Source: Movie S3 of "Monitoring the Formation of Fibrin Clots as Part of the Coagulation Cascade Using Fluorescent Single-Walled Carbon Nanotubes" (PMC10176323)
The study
The authors use near-infrared-fluorescent single-walled carbon nanotubes, coated with DPPE–PEG to bind the blood protein fibrinogen, as probes for studying coagulation in a cell-free solution. Thrombin is the enzyme that converts fibrinogen to fibrin.

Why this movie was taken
It is one of a series in buffer (PBS) with different fibrinogen and thrombin concentrations. This one has the lowest fibrinogen, 0.02 mg/mL, and the highest thrombin, 13 µg/mL final. A 20 µL drop of 1 mg/L nanotubes with fibrinogen sits on a microscope slide, without imposed flow; 10 µL of thrombin is added a few seconds into imaging, at a moment not marked in the frames. Single greyscale panel: nanotube emission above 900 nm, excited at 730 nm, 100× objective. Fibrinogen and thrombin are not labelled. Stated interval 200 ms, exposure 150 ms; printed clock 0.0 to 599.0 s; many file frames may be repeats. Scale bar 10 µm.

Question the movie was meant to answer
How do individual nanotubes move over time at these protein concentrations, and does their motion change after thrombin is added?

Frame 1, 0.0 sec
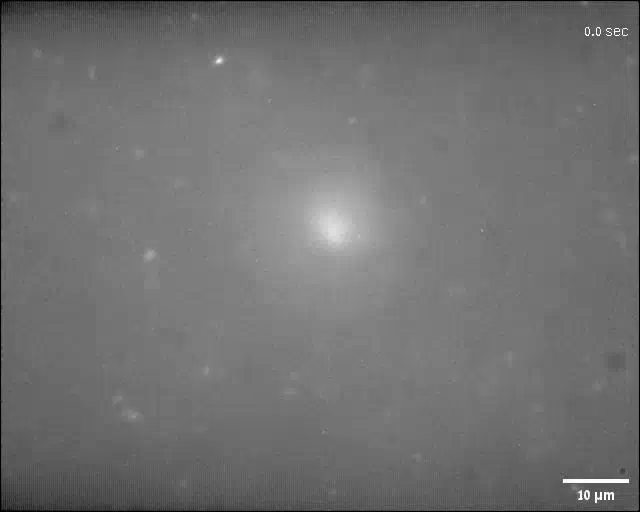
The nanotubes here are tracers for a minimal clotting reaction: fibrinogen, no cells, and soon thrombin. Their DPPE–PEG coating binds fibrinogen, so each tube probably carries some of this protein while the rest stays in solution. From other work, thrombin clips fibrinopeptides off fibrinogen and exposes knobs that fit into holes on neighbouring molecules. The resulting fibrin monomers join into protofibrils, which bundle into fibres and, with enough protein, a gel. A tube bound into or caged by that mesh should lose its Brownian freedom, so its motion can report fibrin that is itself invisible here. This mix tests the limits: thrombin is plentiful, so cleavage should be fast, but fibrinogen is roughly a hundredfold below plasma level and may be too sparse to form a spanning network.

At 0.0 s thrombin should not yet have been added, so this is the baseline of dispersed tubes. One compact bright emitter lies near the focal plane, while fainter, blurred spots are scattered around it, as expected for tubes spread through the depth of a drop. The broad central glow could be a large out-of-focus aggregate or uneven excitation. No fibre-like alignment of tubes is seen, and one frame cannot show whether any tube is moving or already stuck to the glass.

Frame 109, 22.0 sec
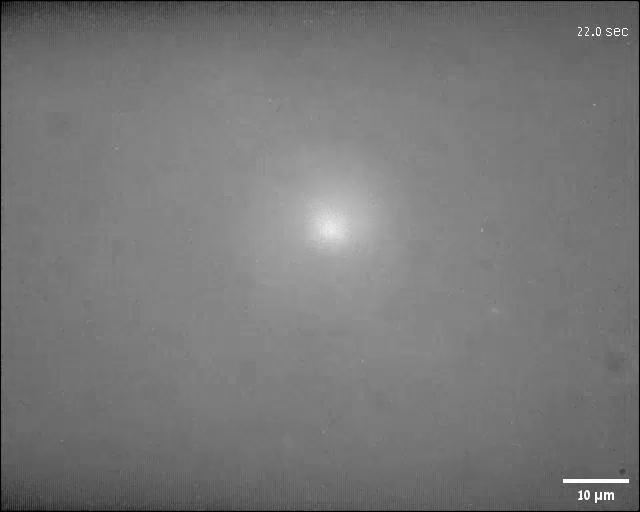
The nanotubes diffuse freely up to about 21 s, so no fibrin mesh is holding them yet. The brightest tube and a fainter neighbour each end up about 2 to 4 µm away after 4 s, in different directions and by winding paths, which fits Brownian motion better than a shared current. Second-to-second steps across the field suggest a diffusion coefficient of roughly 1 to 2 µm²/s, but so few tubes in 20 s leave this baseline very uncertain. Other tubes come and go as they cross the shallow focal depth.

Within the one second after 21 s almost every resolvable tube disappears, while the diffuse background becomes smoother and about a tenth brighter. This is probably the thrombin drop arriving: its flow could smear tubes within one 150 ms exposure, or the impact could shift them out of focus. Simple dilution should have dimmed the background, not raised it. Clotting should slow and retain tubes rather than erase them, so this is not evidence of fibrin.

The central glow stays put throughout, making uneven illumination or an optical background likelier than the drifting aggregate I suggested. A few fixed pinpoints also persist and are probably camera pixels, not captured tubes.

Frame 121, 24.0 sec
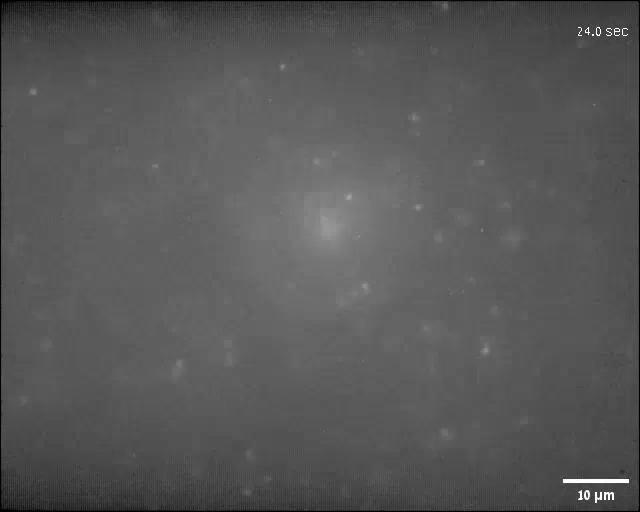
The nanotubes are back in view within about 2 s, so the blank period was a brief disturbance rather than loss of the probes. At 23.0 s only one distinct patch shows, a smear several micrometres long, as expected for a tube or small cluster carried along during the exposure. By 24.0 s twenty or more compact spots are scattered across the field, a few slightly elongated. This fits thrombin injection, with flow or defocus that is now settling, and it argues against dilution as the cause of the disappearance.

The diffuse background, by contrast, has fallen by about a quarter since 22 s. The fixed pinpoints keep their brightness, so this is a real loss of light from the sample and not a change of display. Liquid poor in tubes may have displaced the out-of-focus tubes that supply the haze, although a change in focus or drop shape could also lower it.

Thrombin has probably reached these tubes, though mixing may be uneven. From known kinetics, this much enzyme should clip fibrinogen within seconds. At tens of nanomolar protein, the fibrin monomers then need longer to meet and assemble. The tubes show no strand-like alignment or clumping, and their mobility cannot yet be judged from one sharp frame.

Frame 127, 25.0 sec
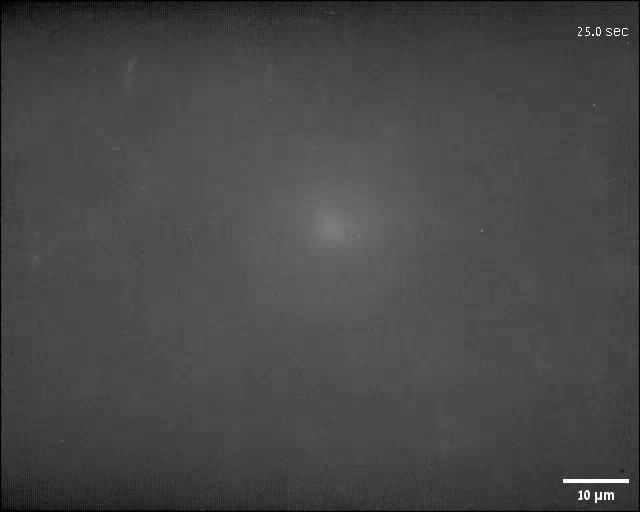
The nanotubes are being swept along again, so the liquid had not settled as I suggested at 24.0 s; that sharp view was more likely a brief lull or a moment of good focus. None of the roughly twenty compact spots remains one second later. What is left is a few faint smears, the clearest about 5 µm long, and several are stretched along roughly the same axis. If that one is a single tube's path during the 150 ms exposure, it moved at around 30 µm/s, far faster than the few micrometres in 4 s seen before the disturbance. A shared direction points to flow, probably from the thrombin drop still mixing in, rather than diffusion.

A focus shift probably contributes, so the disappearance alone cannot rule out some tubes stuck to the glass. Thrombin may already be cleaving fibrinogen, but no tube shows capture, and mobility cannot report fibrin until this flow decays.

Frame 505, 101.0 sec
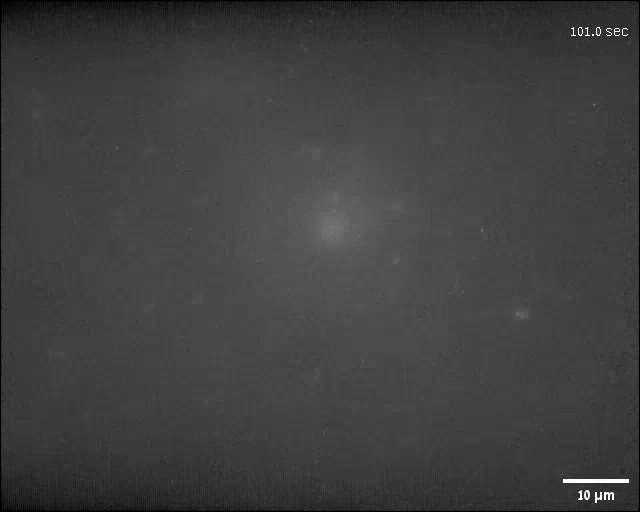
The nanotubes are still mobile more than a minute after the disturbance, so no fibrin network is yet holding them in this plane. The fast flow has eased almost at once: by 26 s some twenty tubes are again compact spots, a few still elongated, and they remain compact from then on. None of the clear spots stays in place across samples about 13 s apart, and their steps from one second to the next imply a diffusion coefficient near 2 µm²/s, with only weak shared drift. That lies within the poorly measured pre-thrombin range, so no slowing is detected. Only the fixed pinpoints persist.

Thrombin outnumbers fibrinogen several-fold in molecules here, so much of the fibrinogen has probably been cleaved if mixing is good. The likeliest limit is then too little fibrin: short oligomers or scattered fibrils could form, and even coat tubes, without caging them.

The diffuse background settles at about 60% of its displayed level before the disturbance and stays there, and tubes in focus thin out after the first 20 s. The thrombin drop has probably pushed tube-rich liquid aside or diluted it; defocus or settling could add to this. The roughly 2 µm patch at 101 s could be a small cluster or a blurred tube.

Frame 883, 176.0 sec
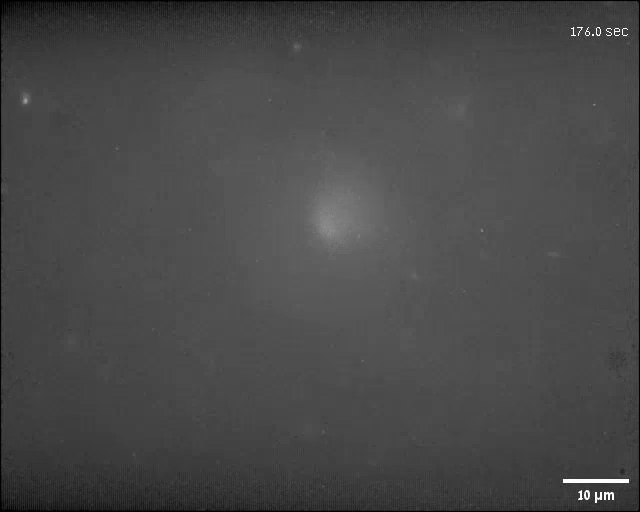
The nanotubes stay mobile through 176 s, about two and a half minutes after the disturbance, so fibrin has still not formed a mesh that holds them in this plane. Every clear spot is replaced by others elsewhere within 12 to 13 s. Steps from one second to the next give a diffusion coefficient near 1.7 µm²/s and no clear shared drift, so Brownian motion dominates and strong loading by fibrin is unlikely. Two sharp tubes at 164 s and one nearer the field's edge at 176 s cannot be matched with confidence.

With thrombin this abundant, cleavage has probably had ample time if mixing was good, so the continuing turnover favours scarce fibrin as the limit. Loose oligomers could still slow tubes slightly, within the uncertainty of these steps. A few faint tubes close together at 126 s have already scattered or left focus a second or two later, so they are not evidence of lasting clumping.

The diffuse background, including the central glow, begins to brighten slowly while the fixed pinpoints do not, so this is light from the sample rather than display scaling. Tube-rich liquid may be creeping back above or below the plane; a slow change of focus is the alternative. Few tubes are in focus, about half the earlier number, so the brightening is not a readout of clotting.

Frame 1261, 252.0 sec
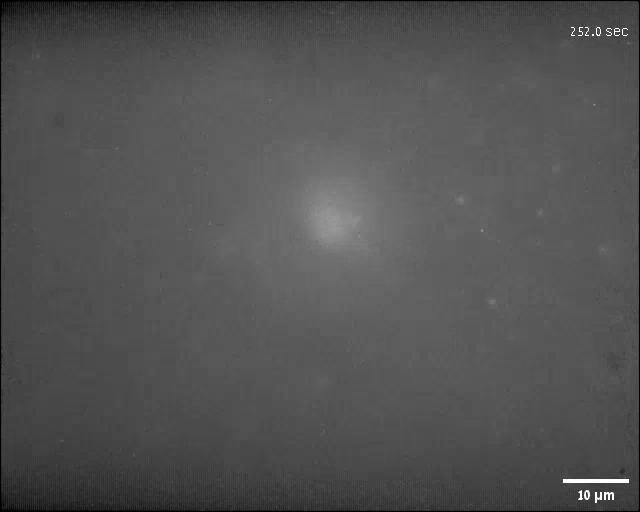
The nanotubes still exchange through the focal plane almost four minutes after the disturbance, so cleaved fibrin has not assembled into a network that holds them here. Two sharp tubes at 189 s are gone by 202 s, and none of the clear tubes seen later can be followed from one 12 to 13 s sample to the next. A tube moored in a gel would reappear at the same place.

Tubes in focus are at their sparsest in this interval, about half as many per frame as before thrombin. Capture on the glass elsewhere, settling, or lingering thrombin-rich liquid poor in tubes could each explain that. A gentle shared drift, under 1 µm/s, may be starting, but diffusion still dominates from second to second.

Fibrinogen on the tube coats, once cleaved, could in principle let tubes bridge to one another, but no growing clump appears. The few faint emitters at 252 s lie several micrometres apart. Most are on one side of the field, as were most from 202 s, which could be local focus, drift or chance.

One emitter about 2.5 µm long at 227 s may be a long tube, a small bundle or a tube smeared by motion. Short fibrin oligomers could still be present, since the few steps available would not reveal modest slowing.

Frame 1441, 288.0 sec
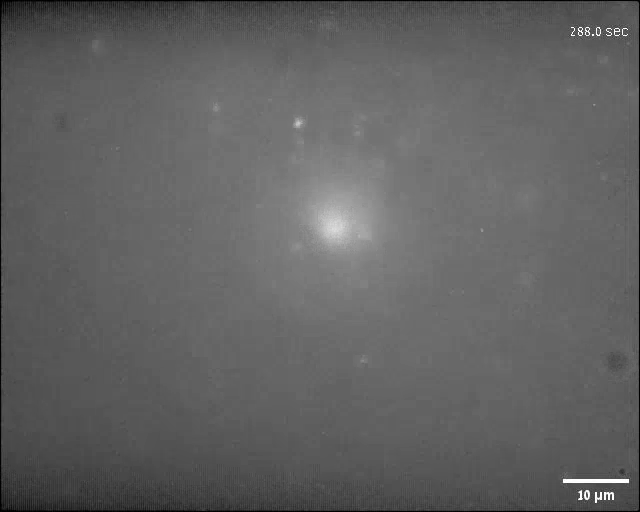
The nanotubes are now being carried slowly through the field as well as diffusing, more than four minutes after the disturbance, so fibrin still does not hold them. Their average motion has a shared component of roughly 0.6 to 0.8 µm/s, on top of second-to-second steps that imply a diffusion coefficient near 1.6 µm²/s. A gel in this plane would resist both. The brightest tube at 282 s is probably the same one seen at 288 s, about 4 µm away, and a dimmer tube probably moved about 2 µm from 276 to 282 s. Both go the same general way as the drift, so neither displacement alone measures diffusion.

The main change is in the light: the diffuse background brightens by about a sixth between 252 and 288 s while the fixed pinpoints do not, and tubes in focus start to become more numerous. Tube-rich liquid is probably returning to the region the thrombin drop had cleared, carried by slow flow in the open drop; a focus change could contribute. Flow of this kind is known in evaporating drops, where it drags suspended particles along (PMC9682619).

The faint neighbours at 288 s remain separate, so nothing here shows capture or clumping. Thrombin has probably cleaved most of the fibrinogen, but the fibrin seems too sparse to confine tubes here.

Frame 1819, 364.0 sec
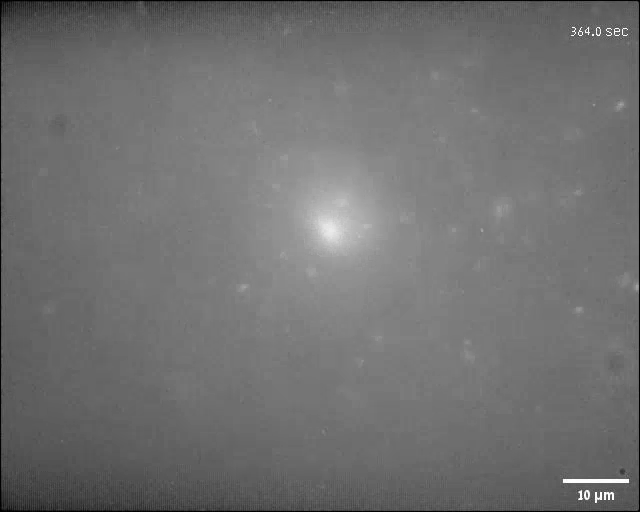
The nanotubes are still not held in place more than five minutes after the disturbance: they drift together at about 1.1 µm/s and diffuse on top of that, so fibrin has not formed a mesh that cages them in this plane. Drift alone would carry a tube about 13 µm in 12 s. The change of clear tubes between samples, such as the two sharp ones at 338 s missing by 351 s, is therefore expected and says little about slight slowing. Their second-to-second spread, with drift removed, still implies about 2 µm²/s.

The close pair or small cluster at 351 s is a moving object: two emitters about 2 to 3 µm apart appear together from 349 to 352 s, turning about each other, and only one compact spot is left by 353 s. This could be a chance approach, or two tubes briefly joined that then turned or left focus. It shows neither stable bridging nor its absence.

Tubes in focus have roughly doubled since the sparse period at about four minutes, and the diffuse background is back near its level before thrombin. Both changes build up steadily, so tube-rich liquid has probably remixed into this region, with evaporation or settling as possible helpers. The rise is not accumulation by capture, because the added tubes keep moving. Prolonged thrombin exposure without immobilization still favours scarce fibrin as the limit.

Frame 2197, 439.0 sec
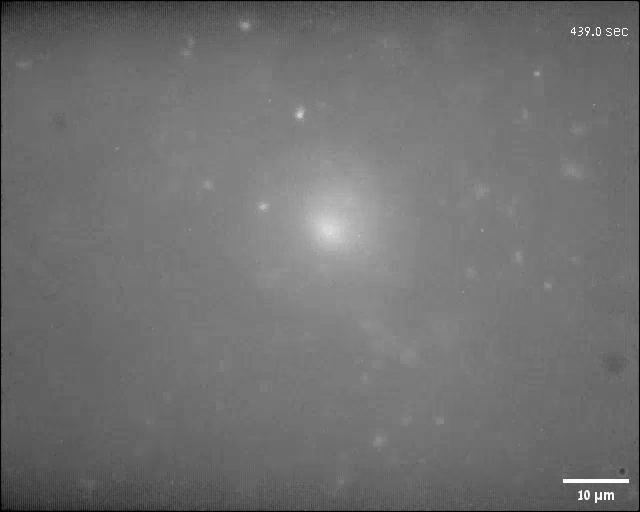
Fibrin still has not caged the nanotubes about seven minutes after the disturbance, and the crowd of emitters at 364 s was not the start of capture. None of its clear tubes stays in place at 376 s, because the whole population keeps drifting at about 1.2 µm/s while diffusing. The weighting toward one side is lost and later returns, so flow, focus or chance explains such imbalances better than local clotting.

Tubes in focus keep increasing, to more than before thrombin was added, while the diffuse background has levelled off near its starting brightness. This fits tube-rich liquid being carried in, perhaps with some concentration near this plane by evaporation or settling.

A loose group of about five tubes beside the central glow at 427 s is already spreading or leaving focus by 430 s, so those tubes are not lastingly bridged. The faint haze left nearby is probably defocused tubes; fibrin itself would be dark.

With drift removed, the steps from one second to the next imply about 1.4 µm²/s. That is somewhat below the previous interval, though the uncertainties nearly meet. Small fibrin oligomers could be loading the coats, or longer, slower tubes may now be in view, but a firm mesh should have held some tubes in place.

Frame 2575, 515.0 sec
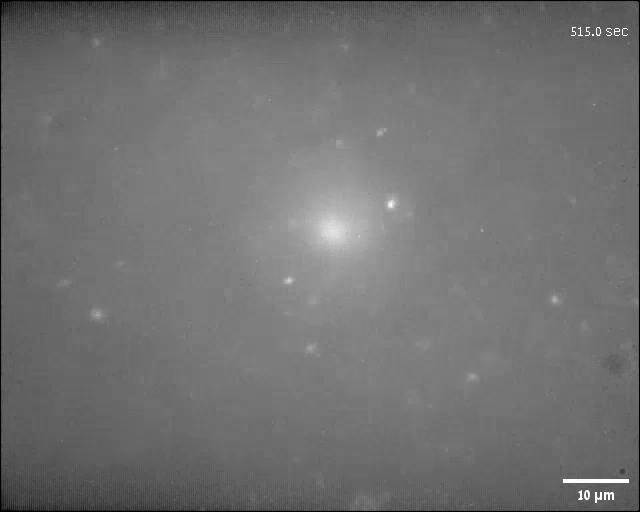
Even about eight minutes after the disturbance, fibrin has not locked the nanotubes in place in this plane. They are still carried along together at about 1.3 µm/s, so each clear tube is far from its spot 12 to 13 s later. The compact spots at 515 s show that this drift is gentle compared with the fast flow at thrombin addition.

The pair or small cluster at 452 s travels as a group: two emitters roughly 2 to 5 µm apart move the same way from 451 to 455 s and then blur out of focus. Its absence at 464 s therefore does not show that the tubes separated. A shared current explains the common path, and a brief or loose bridge between coats is possible but unproven.

Blurred emitters at 477 and 490 s lie about 5 µm apart but cannot be taken as one tube, because drift alone would have carried it three times as far and other tubes pass through in between. Second-to-second steps are the better test: with drift removed they imply about 1.5 µm²/s, far from arrest.

With cleavage probably long finished if mixing was good, more waiting has still produced no cage. This fits a shortage of fibrin better than slow thrombin, although short oligomers, or fibrin elsewhere in the drop, would go unseen.

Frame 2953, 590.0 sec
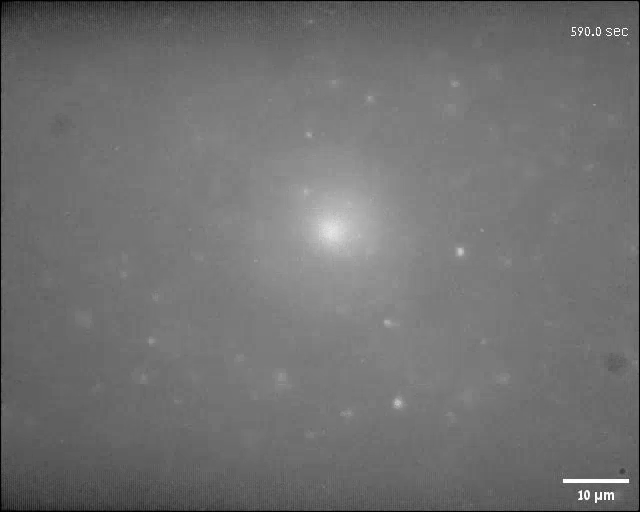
Fibrin still has not gripped the nanotubes more than nine minutes after the disturbance, so the reaction is nearing its recorded end without a visible gel in this plane. The tubes continue to drift together at about 1.2 µm/s, which would move each by roughly 14 µm in 12 s. Near neighbours 12 s apart are therefore usually different tubes: the bright one beside the central glow at 515 s blurs out of focus within 3 s, so it is not shown to be the one nearby at 527 s.

The blurred emitters at nearly the same place at 565 and 578 s are also different tubes passing through, since the spot is empty at 566 s and the later tube arrives and moves on between 577 and 579 s. Neither is a captured tube. The small group near the glow at 553 s has likewise dispersed or left focus by 565 s, again without evidence of stable bridging.

With drift removed, second-to-second steps imply about 1.0 to 1.2 µm²/s, roughly half the value earlier after thrombin. Fibrin oligomers loading the coats could cause such drag, but longer tubes coming into view or steadier flow could too, and the pre-thrombin value is too uncertain for comparison. Too little fibrin to form a spanning network remains the likeliest explanation for the lack of arrest.

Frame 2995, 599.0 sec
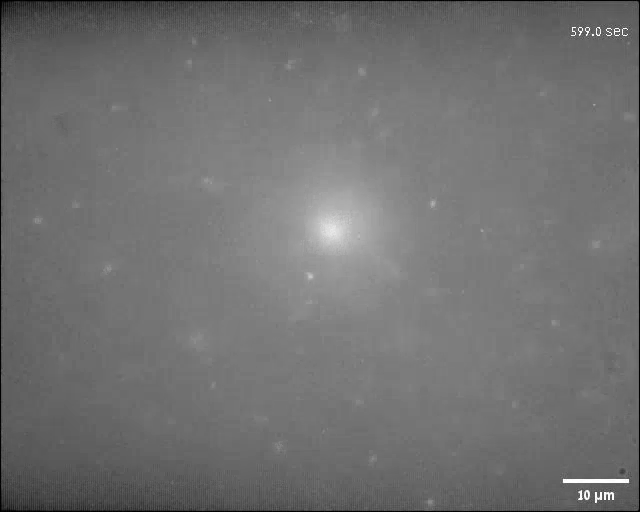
At the end of the recording, fibrin still leaves these nanotubes diffusing freely, and their steps of 1 to 2 s give direct evidence. Four tubes can be provisionally followed from 590 to about 596 s; most steps are 2 to 5 µm, in changing directions. One bright tube moves about 3 µm, then turns and moves about 5 µm. Changing directions show Brownian motion, but across all tubes a shared drift of roughly 1 µm/s persists beneath it.

With that drift removed, the steps imply a diffusion coefficient of roughly 1.2 µm²/s, plausible for short, coated tubes in watery liquid. It falls within the broad range of the sparse pre-thrombin estimate but below the value of about 2 µm²/s seen in the first minutes after thrombin. Modest drag from fibrin on the coats is therefore possible, though a shift toward longer tubes would look the same. In 12 s a tube would spread about 7 to 8 µm by diffusion and be carried about as far or farther by the drift.

Thrombin has probably converted much of the fibrinogen, but too little fibrin seems available to build a caging mesh. A network outside this plane remains possible.

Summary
The DPPE–PEG-coated nanotubes act as tracers for dark fibrin. From other work, thrombin clips fibrinogen into fibrin monomers, which assemble into protofibrils and, given enough protein, a mesh that would confine the tubes. Here thrombin outnumbers fibrinogen several-fold, so cleavage is probably quick if mixing is good, while fibrin supply is probably limiting. Up to about 21 s the tubes are dispersed and diffuse. Between 21 and 26 s liquid movement, probably from thrombin addition, smears or removes them from view, with a brief sharp interval at 24 s, and the diffuse background falls by more than a third. Compact, diffusing tubes return by 26 s. They thin to about half the pre-thrombin number by three to four minutes, then rise to more than before, while the background recovers fully between about 100 and 360 s. From about four minutes the tubes also share a slow drift, near 1.2 µm/s from about five to nearly ten minutes. Neither fixed captured tubes nor lasting clumps appear through 599 s.

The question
Individual nanotubes diffuse in three dimensions throughout and are never arrested. Of the clear tubes, 1% or fewer have any tube at the same spot 12 s later, close to chance; in another movie of this series, where tubes visibly lock in place, 70 to 90% do. Motion does change in two milder ways. A shared drift appears, and the diffusion coefficient with drift removed goes from about 2 µm²/s at 60 to 360 s to about 1.3 µm²/s at 420 to 600 s. Whether that is slower than before thrombin is unresolved, because the baseline is some 20 s of sparse tubes, compatible with anything from near arrest to 3 µm²/s, and its end is inferred since addition is unmarked. Fibrin is unseen, so too little of it is an inference.

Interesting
First, abundant thrombin does not lead to visible caging within ten minutes. Fibrin may be below the amount needed for a spanning mesh, or the pores may be too wide to confine tubes. I am confident of no lasting capture in this plane, but only moderately of the cause. Raising fibrinogen at fixed thrombin, with labelled fibrinogen and fibrinopeptide release measured, would separate failed cleavage from failed assembly.

Second, tubes step about a third less freely, by diffusion coefficient, late in the movie than early after thrombin. Fibrin oligomers loading the coats could do this; longer tubes coming into view or unsteady early flow could too. Close pairs at 349 to 352 s and 451 to 455 s move together for a few seconds before separating or leaving focus, so brief bridging is neither shown nor excluded. Confidence is low; repeating with the knob-blocking peptide GPRP and without thrombin, following each tube's length, would test this.

Third, the background and the number of tubes in focus fall after the disturbance and then recover over minutes, while fixed pinpoints hold their brightness, so display scaling is not the cause. Tube-poor thrombin liquid displacing the tubes, then remixing by slow flow, is likeliest; flow in open drops can be driven by evaporation (PMC9682619). Focus or drop-shape change is the alternative. Confidence is moderate that flow is involved, because tubes visibly drift together. A sealed chamber, focus lock and a no-thrombin buffer control would distinguish them.

